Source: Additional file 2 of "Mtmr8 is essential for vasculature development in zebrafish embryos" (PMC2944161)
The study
The authors inject zebrafish embryos with an antisense morpholino against mtmr8, which encodes a myotubularin-family phosphatase, and examine blood vessel development and its links to PI3K, Hedgehog and Vegf signalling.

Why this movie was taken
It is one of two movies of blood circulation in the trunk of early embryos, one at 28 hours post fertilization (hpf) and one at 36 hpf; from the file number and caption this is the 36 hpf one, though no label in the frames confirms the stage. Two living embryos are shown side by side, anterior up: left, injected with control morpholino (Cont-MO); right, injected with mtmr8 morpholino, same stage. The image is greyscale and appears to be transmitted light; no fluorescent marker is mentioned for this movie, so blood cells are followed by their own movement. The fish strain, frame interval and scale are not stated, and there is no printed clock or scale bar. 240 frames.

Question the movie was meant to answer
How does blood cell movement in the trunk vessels compare between the control and the mtmr8 morpholino embryo at this stage?

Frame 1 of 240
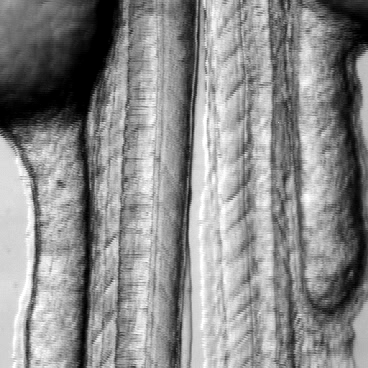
Each embryo's trunk holds a closed circulatory loop. The heart drives blood tailward through the dorsal aorta, just beneath the notochord, and the posterior cardinal vein, between aorta and yolk extension, returns it. In zebrafish, circulation normally starts at about 24-26 hpf, so by 36 hpf primitive red cells should be streaming both ways, with intersegmental vessels sprouting between the somites. Vessel formation depends on Hedgehog signalling from the midline, which promotes Vegf expression in the somites; Vegf then acts on endothelial cells, partly through PI3K. Mtmr8, as a myotubularin-family phosphatase, probably acts on the phosphoinositide lipids that PI3K also handles, so its knockdown could disturb vessel assembly. Stalled flow could also reflect a weak heart or few blood cells.

The embryos lie back to back. The control shows yolk, yolk extension, a cross-striped notochord of what are probably vacuolated cells, and the neural tube along its dorsal side. The morphant also has a segmented trunk, with oblique somite boundaries, and its yolk extension ends within view, so gross axial patterning has gone ahead. In both, the vessels should lie in the strip between notochord and yolk extension, where the unlabelled tissue looks grainy. One still cannot separate circulating cells from stationary ones, so flow remains undetermined in either embryo.

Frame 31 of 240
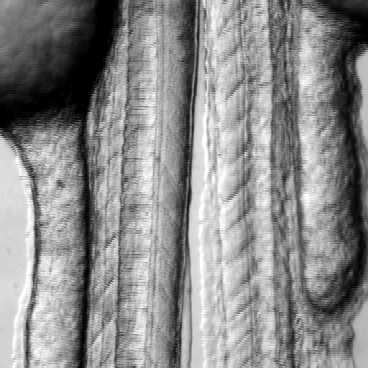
Red cells stream continuously through both of the control's axial vessels. Two narrow, parallel bands run the length of the trunk, one just beneath the notochord (dorsal aorta) and one beside the yolk extension (posterior cardinal vein), and their contents are wholly replaced from each frame to the next. Change within the bands is five to six times that in the notochord or yolk extension, so flicker cannot explain it. The cells are so crowded and fast that none can be matched between frames, so direction cannot be read; by position, aortic flow should run tailward and venous flow headward.

The morphant does have circulating cells, but few. Just behind the end of its yolk extension, where caudal venous blood drains into the cardinal vein, a dark cell creeps headward over about twenty frames, at roughly a tenth of a somite length per frame, and further cells enter behind it. Only faint single-frame spots appear along the vein ahead. Its circuit is therefore open to some blood, with far less traffic than the control.

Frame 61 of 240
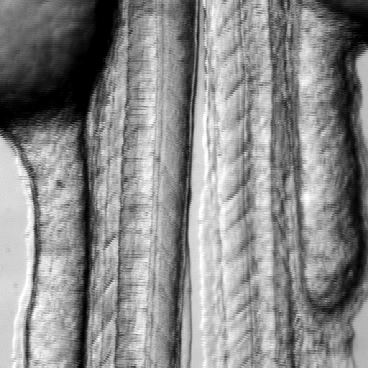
The control's circulation stays brisk and steady: cells in the aorta and cardinal vein are again exchanged completely at every frame, while the notochord and somite boundaries beside them hold still. Nothing in either vessel slows, empties or clogs.

In the morphant, blood arrives in ones and twos with gaps between. Cells run headward behind the yolk extension early in the interval, again around frames 44-47, and again around 50-52, each covering about a quarter of a somite length per frame, and between these passages the vein there looks empty. Near the end, dark spots begin to appear in the strip beneath the notochord, the expected place of the dorsal aorta, so a denser batch of cells is probably entering from the heart side. Such intermittent traffic shows that the channels have lumens. It could mean few cells in circulation, weak or irregular pumping, or narrow vessels that pass cells slowly; the trunk view does not separate these.

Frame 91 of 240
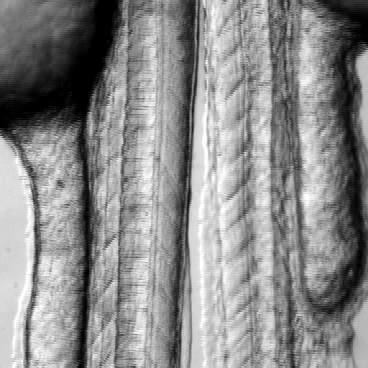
A burst of blood cells passes through the morphant's axial vessels, the densest traffic it has shown. Around frames 58-66, dark spots fill the aortic strip beneath the notochord, appearing progressively farther tailward. Around frames 67-75 a crowded file of cells then runs headward behind the yolk extension, and spots turn up along the cardinal vein beside the extension. Artery before vein is the order expected of one batch going round the loop, although the tail, where it would turn, is out of view. Along the cardinal vein each spot usually lasts one frame, so cells probably move faster there than behind the extension, or pass only briefly through focus. Both axial vessels are evidently patent enough to carry cells, which argues against complete failure of vessel assembly in this embryo. After about frame 83 the vein behind the extension falls quiet.

The control shows no such bursts: cells in its aorta and vein are replaced at every frame, so its vessels stay continuously filled.

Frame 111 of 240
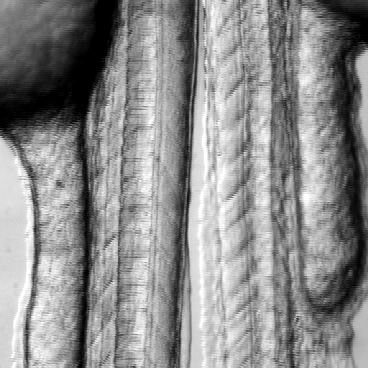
The morphant falls back to sparse, intermittent flow after its burst. Its vein behind the yolk extension stays almost empty until about frame 94, when a few cells run headward; another group follows around 104-107, and more enter as the interval closes. Each moves about a quarter of a somite length per frame. The wavy lines beside the yolk extension keep their arrangement, so they are fixed tissue or vessel walls, with cells passing among them. A small sharp speck just behind the extension also stays put and is not a blood cell.

The control keeps exchanging the whole contents of its aorta and cardinal vein every frame. The faint dark patches beside its yolk extension come and go because dense, fast-moving blood is sampled at a different moment in each frame; a patch that seems to strengthen in place is a new set of cells. The morphant is probably viewed in a slightly different plane, with somite boundaries sharper than the notochord, so its deeper aortic traffic may be undercounted.

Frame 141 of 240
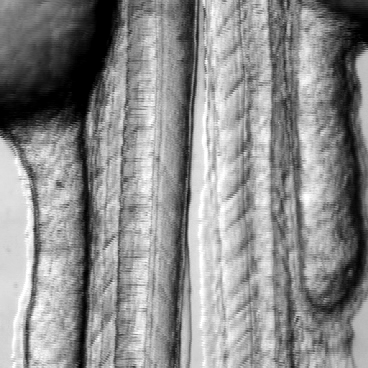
The morphant's circulation continues at a trickle. Small groups of cells run headward behind the yolk extension at about frames 111-116, 120-121 and 124-126, and then the vein there is nearly empty to the end of the interval. Occasional single-frame spots farther forward along the cardinal vein suggest that some of these cells travel on toward the heart. The gaps are longer than the time a cell takes to cross this stretch, so what is missing is mainly cells per unit time, and slow movement alone would not produce them.

In the control, cells in the aorta and cardinal vein are still replaced at every frame, with no gaps.

The morphant's somite boundaries stay distinct, with no visible tissue breakdown, which does not conflict with poor perfusion: zebrafish embryos can survive for several days without circulation (PMC7554775). Scarce circulating cells and feeble output from the heart both fit this pattern.

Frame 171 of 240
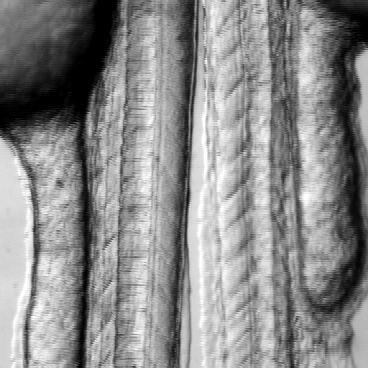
Two more groups of cells return through the morphant's vein. At frames 143-147 and again at 153-157, a file of dark cells runs headward from the tail into the strip behind the yolk extension, each cell advancing about a fifth of a somite length per frame; a few stragglers follow around 161-170. Spots then appear farther forward along the cardinal vein at about frame 150, consistent with the first group moving on. The repeated route and direction show a real venous return, unlike the wandering of a tissue macrophage, and the empty spells between groups show how little blood it carries.

The control's aorta and cardinal vein remain filled, with every frame showing a new arrangement of cells. The somite boundaries and notochord beside them stay fixed, so tissue movement does not account for the exchange. The contrast between the embryos is therefore one of amount and continuity: dense, uninterrupted traffic in the control, and sparse, intermittent traffic in the morphant.

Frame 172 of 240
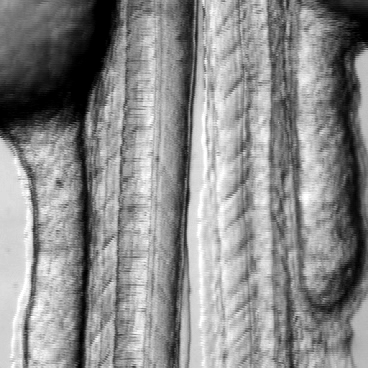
Blood is moving through both of the control's axial vessels. In this single step the cells in the aorta, beneath the notochord, and in the cardinal vein, beside the yolk extension, take up a completely new arrangement. A change this fast is too quick for growth or cell migration, and it is confined to the two vessels. Both embryos slip very slightly together in the same step, but once that slip is allowed for, the vessels still change about three times as much as the notochord or yolk extension. Cells outrun the frame interval, so neither direction nor speed can be read from the match between frames.

In the morphant, no cell is clearly visible behind the yolk extension now; the last few passed just before. This is one of the empty spells in its intermittent venous return, and it does not mean that its flow has stopped for good.

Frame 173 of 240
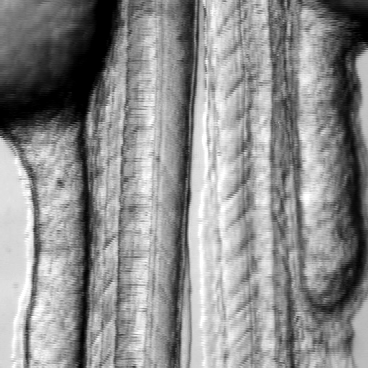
Circulation in the control continues while the whole preparation jolts. Both embryos move together by a very small amount and in the same direction, which is dorsal for the control and ventral for the morphant because they lie back to back. Two animals do not twitch in unison, and neither trunk bends, so the shift is in the mount or camera and carries no information about muscle or heartbeat. With the jolt allowed for, cells in the control's aorta and cardinal vein are still exchanged more than twice as strongly as anything in the notochord or yolk, so the evidence for flow stands.

The morphant shows no cell clearly passing behind its yolk extension in this step. Its vein is between groups, as it has been repeatedly.

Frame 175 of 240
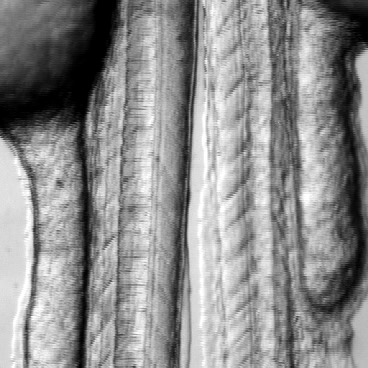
Blood continues to stream through the control's aorta and cardinal vein, whose cells are rearranged at each of these two steps. Both embryos ease back together after the jolt, in the same direction and by a similar small amount, which confirms that the mount or camera moved. A weak twitch or a push from the control's own heart would have moved one embryo without the other.

The morphant's vein behind the yolk extension stays empty over these steps, with the wavy tissue lines beside it unchanged. Such pauses are usual for it and last much longer than the time one cell takes to cross the view. The control has no comparable pause, so the morphant's shortage is in the supply of moving cells. Whether its heart is sending out too little blood, or the blood holds too few cells, cannot be read here.

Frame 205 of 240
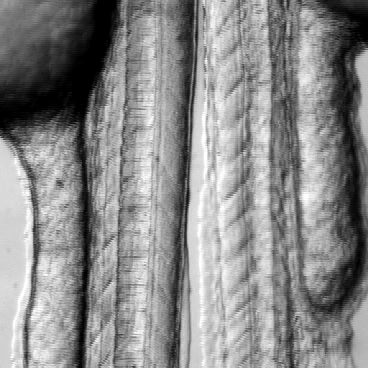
Venous return resumes in the morphant after its pause. Cells run headward behind the yolk extension at about frames 179-181, then as a denser group at 185-189, with stragglers near 195-202, each covering about a fifth of a somite length per frame. Around frames 200-201, spots also appear in the aortic strip beneath the notochord, probably another small batch heading tailward. The morphant's heart, or whatever drives this flow, is therefore still delivering some cells, in small and irregular lots.

In the control, the aorta and cardinal vein stay filled and their cells are exchanged completely from frame to frame. Somite boundaries and notochord stay in register beside them. The difference between the embryos has thus held through every interval so far, with no sign of the morphant catching up or of the control slowing down.

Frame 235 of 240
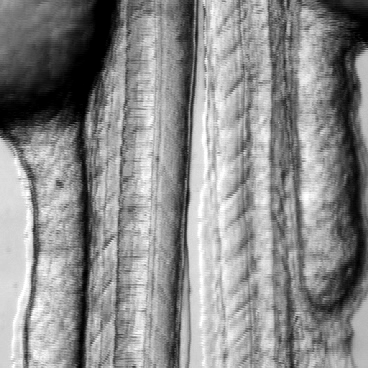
The morphant still circulates a few cells as the recording nears its end. A group runs headward behind the yolk extension around frames 209-215, with spots farther forward along the cardinal vein at about 214-218, and single cells follow around 226-228 and again at about 234. Between them the vein is empty. There is no trend toward fuller flow and no pooling of blood in this stretch, so cells that arrive are carried on.

The control's aorta and cardinal vein remain continuously filled, with new cells in view at every frame. The faint dark patches that deepen and fade beside its yolk extension are this dense traffic seen at successive moments.

Neither trunk grows or remodels, so the recording covers too short a time for vessel development. It compares perfusion at one stage and cannot say whether poor perfusion comes from narrowed vessels, weak pumping or too few blood cells.

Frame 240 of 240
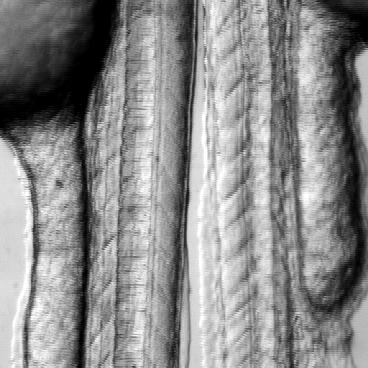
The recording ends with blood moving in both embryos, densely in the control and sparsely in the morphant. The control's aorta and cardinal vein still exchange all their visible cells from one frame to the next.

In the morphant, one cell moves headward behind the yolk extension at about frame 236 and another enters at 237-238 and advances through frame 240, following the route that cells have used throughout. The wavy lines beside the extension stay fixed around them.

This embryo's trunk therefore has a working but poorly supplied loop. Because cells pass through both the aortic and the venous strip, its axial vessels cannot be wholly absent or closed. Narrow or leaky vessels, a weak heart and a shortage of red cells all remain possible, and separating them would need labelled endothelium, labelled red cells and a view of the heart. Intersegmental flow is not visible in either embryo at this resolution.

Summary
The heart drives primitive red cells tailward through the dorsal aorta, and the posterior cardinal vein returns them. Hedgehog from the midline raises Vegf in the somites, and Vegf signalling, with a PI3K branch that affects arterial-venous identity, helps build these vessels (PMC3938420); Mtmr8 probably acts on the same class of lipids.

No frame interval is given, so times are frame numbers. From frame 1 to 240 the control streams blood without pause: two bands, beneath the notochord and beside the yolk extension, exchange their cells completely at every frame, changing five to six times as much as the tissue around them. The morphant circulates far fewer cells. Roughly two dozen small groups or single cells run headward just behind its yolk extension, at about 0.1-0.4 somite lengths per frame, and cells are visible there in only about a third of frames. Its densest traffic is a burst in the aortic strip at about frames 58-66, followed by a crowded file in the vein at 67-75. A jolt at frames 172-175 moved both embryos together and is not biological. Neither trunk grew or remodelled.

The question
The movie answers clearly for these two embryos. The control has dense, continuous flow in both the aorta and the cardinal vein. The morphant has strongly reduced, intermittent flow, but not none: venous cells plainly move headward, and some cells pass in the aortic strip, probably tailward. The control's direction cannot be read here because cells outrun the frame interval; in the study's 28 hpf movie, the control's aortic cells shift tailward and its venous cells headward, which supports the identification of the vessels. One embryo per treatment, a possible difference in focal plane and no view of the heart leave the cause open.

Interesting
1. The morphant's blood comes in bursts separated by empty spells. This could reflect few red cells, weak or irregular pumping, or cells held up and released upstream. Confidence in the intermittence is high, in its cause low. Fast imaging of gata1-labelled red cells together with the heart would separate these.

2. In the study's 28 hpf movie, I found no cells streaming along the morphant's trunk, whereas this later morphant has a trickle. Circulation may start late, or the two embryos may differ in severity. Confidence in a delay is low. Following the same embryos from 24 to 48 hpf, with counts of passing cells, would test it.

3. The morphant's axial vessels carry cells in both the arterial and the venous strip, so they are at least partly open. A partial defect of the vessels remains possible. Confidence is moderate. A kdrl reporter with dye injection would show lumen width, leaks and connections.

4. The morphant's yolk extension ends within view, while the control's continues beyond it. Earlier work on mtmr8 morphants reports delayed development and shorter, curled trunks (PMC2656612), but positioning could also explain it. Confidence is low. Somite-matched measurements, with mutants and mRNA rescue, would test it.

